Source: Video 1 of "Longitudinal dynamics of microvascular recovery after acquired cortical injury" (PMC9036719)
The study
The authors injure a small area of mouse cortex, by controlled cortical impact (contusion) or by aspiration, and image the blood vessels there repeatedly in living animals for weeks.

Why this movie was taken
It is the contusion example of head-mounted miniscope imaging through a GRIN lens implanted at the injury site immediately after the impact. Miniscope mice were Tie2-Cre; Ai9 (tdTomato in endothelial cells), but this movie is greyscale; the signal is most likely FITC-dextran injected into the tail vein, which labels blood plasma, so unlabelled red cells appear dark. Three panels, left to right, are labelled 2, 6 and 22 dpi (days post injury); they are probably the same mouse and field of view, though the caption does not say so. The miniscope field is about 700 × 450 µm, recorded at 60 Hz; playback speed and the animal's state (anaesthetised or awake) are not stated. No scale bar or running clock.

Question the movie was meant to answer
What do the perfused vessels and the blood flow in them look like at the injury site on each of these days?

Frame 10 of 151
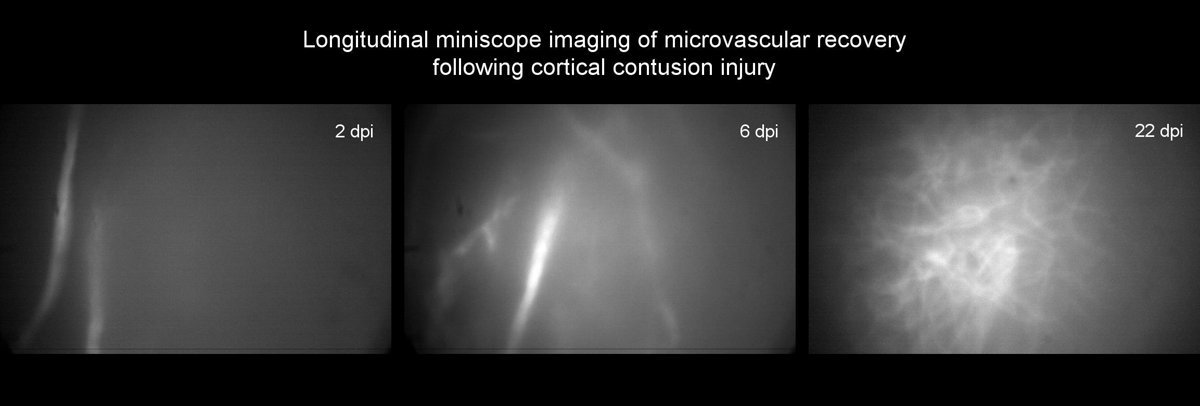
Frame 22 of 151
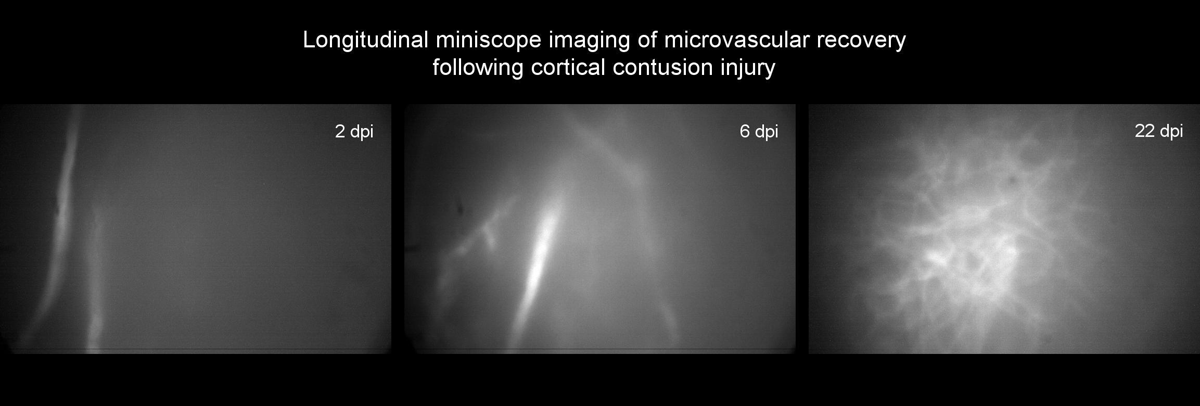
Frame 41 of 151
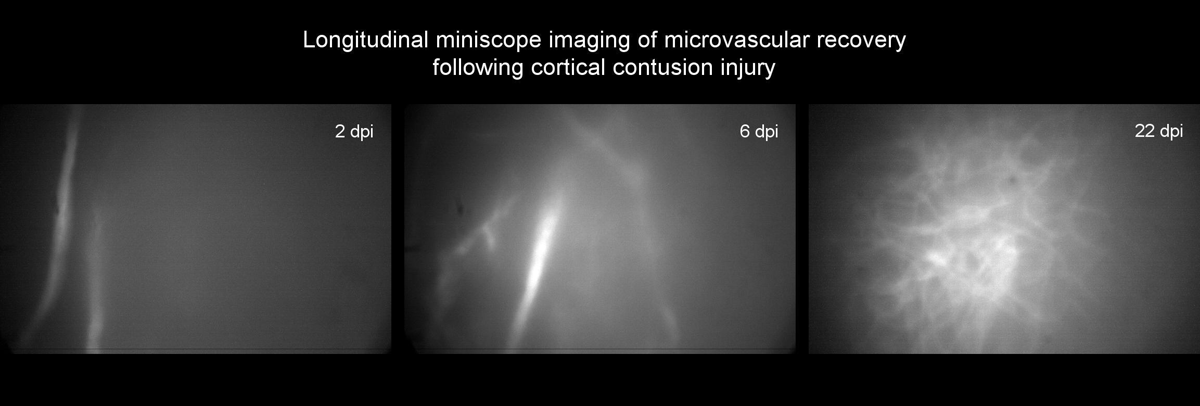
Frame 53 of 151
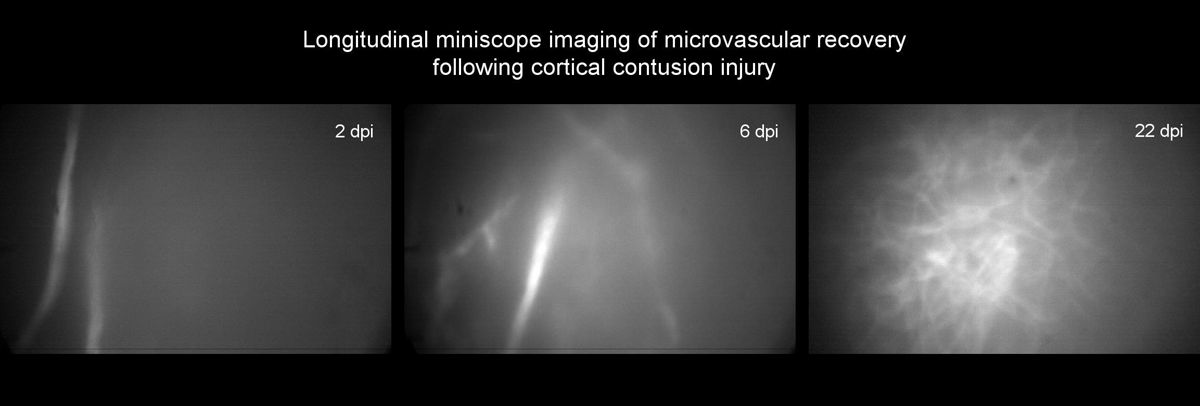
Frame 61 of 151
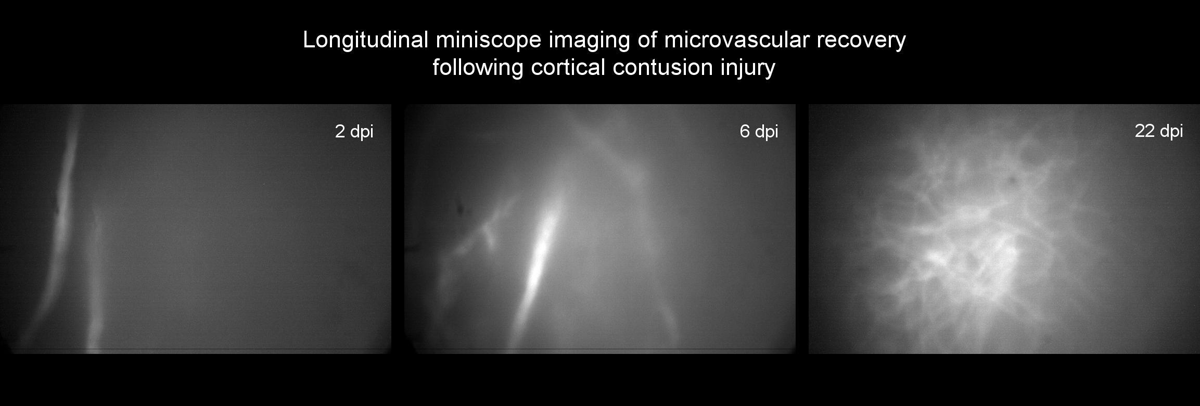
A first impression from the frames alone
Blood in narrow vessels of the 22 dpi network may run unusually fast. Tracked slugs move at about 35 µm per frame in the thin marginal vessel and 55–65 µm per frame beyond the loop. At 1/60 s per frame that is about 2–4 mm/s, above the roughly 1 mm/s typical of cortical capillaries. If these vessels are capillary-like, the network could be acting as a low-resistance shunt, filling well with plasma while blood passes too quickly for normal oxygen exchange. Density of perfused vessels would then overstate functional recovery. Widefield blur hides true calibre, so they could instead be small arterioles or venules.

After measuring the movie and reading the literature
Fast blood in two vessels of regrown network
Three weeks after a brain bruise, blood in two followed vessels moves at about 2 and 3.5 millimetres per second if the film runs at its recorded rate, which is real movement at an ordinary speed for small supply or collecting vessels and does not show that blood bypasses the tissue.

Three weeks after contusion, the injury site holds a dense network of perfused vessels. The first reader said blood in two narrow vessels moves about 35 and 55-65 µm per frame. Both numbers hold. A bright plasma slug crosses the field in frames 9-13, passing both limbs of the oval loop. Over the whole movie the blood pattern in this vessel shifts 58.9, 114.3 and 175.0 µm over one, two and three frames, far above shuffled controls. The thin upper vessel shifts 35.7, 69.6 and 98.2 µm; its third lag is only just above chance and single-frame estimates are noisy. So 2 of 5 hand-traced vessels support the claim; two others are fast at one lag only and one short vessel barely moves.

Speed depends on the frame interval. If frames are 1/60 s apart, the 2 and 6 dpi panels pulse at 600 and 500 per minute, good mouse heart rates. But the 22 dpi panel's clear peak is 14.3 Hz, which must then be a harmonic or alias; at 30 Hz it would itself be a heart rate. Sixty hertz is favoured, not proven. Speeds would be about 3.5 and 2.1 mm/s, or half that.

The step to capillaries acting as a shunt is untested. No wall-cell label, true calibre, arteriole-to-venule path or oxygen measure exists. In healthy mouse cortex, venules average 2.4, arterioles 5.6 and the first two capillary orders 4.3 and 2.8 mm/s, against about 1.0 for all capillaries (PMC10362155). The measured speeds are ordinary for any but an average capillary. I first thought that an arteriolar branch fed both the loop vessel and a neighbour; a direct test went against it, since their feeding spots predict one vessel each and the two vessels are uncorrelated. Vessel type therefore stays open. Slowing along the loop vessel from about 95 to 57 µm per frame is only weak support for the arteriolar side.

Consistent fast segments also occur in both other movies, 4 of 24 and 2 of 13 tested, so this is not peculiar to the 22 dpi network. None shows uninjured cortex.

The paper already plots faster flow after injury than in controls (Fig. 6), with averages to about 1.6 mm/s. It discards infinite slopes in 60-µm segments, so very fast vessels may be understated; my copy of the method suggests this but underestimates slow flow too. It does not discuss shunting; the idea is established theory.

Verdict: real movement in two vessels of one mouse, at ordinary small-vessel speed; shunting about 5%.

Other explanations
(1) Shunting capillaries: the theory exists (PMC4441906) and widths overlap large capillaries; no arteriole-to-venule path, oxygen or transit time in the movie. About 5%. (2) Frame interval twice as long, speeds 1.0-1.9 mm/s, about 15-20%. For 60 Hz: peaks at 9.93 Hz (2 dpi) and 8.34 Hz (6 dpi), i.e. 600 and 500 beats/min, clear in 4 of 4 and 3 of 4 traces. Against: at 22 dpi, the panel that matters, the significant peak (3 of 4 traces) is 14.3 Hz, or 858/min, too fast for a heart rate unless it is a second harmonic of 7.15 Hz or an alias; 7.15 Hz is not significant by itself (p about 1); at 30 Hz the 14.3 Hz peak would be 429/min. (3) Aliasing or noise: excluded for A, nearly so for B (lag 3 marginal); not excluded for C and D. (4) Isoflurane vasodilation: 0.8-1.6 Hz motion fits breathing (inference), state unstated; could add to any of these. (5) Unassigned, about 10%.

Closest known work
Nearest: PMC9036719 (source, opened): same preparation, injured-mouse velocity above control; averages lower (to about 1.6 mm/s), no shunt idea. PMC10362155 (opened at passages): healthy mouse cortex speeds by vessel class, covering the speeds here; no injury. What is left as new is only the speed of two vessels in one 22 dpi field. PMC12081204 (opened at passages): widefield capillary tracking, baseline means 0.91-0.99 mm/s, cites a distribution peaking at 1-3 mm/s; subarachnoid haemorrhage. PMC7077429 (opened at passages): capillaries under 1 mm/s, arteries 5-20, veins 1-10 mm/s; acute mild TBI, slower flow. PMC4441906 (opened at passages): functional shunting through fast capillaries as theory; not regrown vessels. PMC13681361 (title and opening only): capillary stalling after TBI.

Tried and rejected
Shared arteriolar feed of A and C: tested, rejected. C (157 µm/frame) and D (145): lag 1 only, not relied on. E: near zero but only 51 µm long, so a weak check that slow values can be returned. First pixel run gave blank maps from zero-valued rows; redone. Heartbeat in speed: A best fit R2 0.17, null 0.23; B 0.62, null 0.71. Segmentation found only 4 testable segments at 22 dpi, and many lag-2-inconsistent ones elsewhere. An approximate copy of the paper's slope method returned about 0.44 and 0.40 mm/s for simulated 2.1 and 3.5 mm/s without noise and 0.09-0.5 mm/s on real A and B; but it also halved slow simulated flow (0.17 for 0.3 mm/s) and is not their code, so it only suggests that published maps may understate fast flow. Searches for fast flow in newly formed vessels after injury gave nothing closer; not exhaustive.

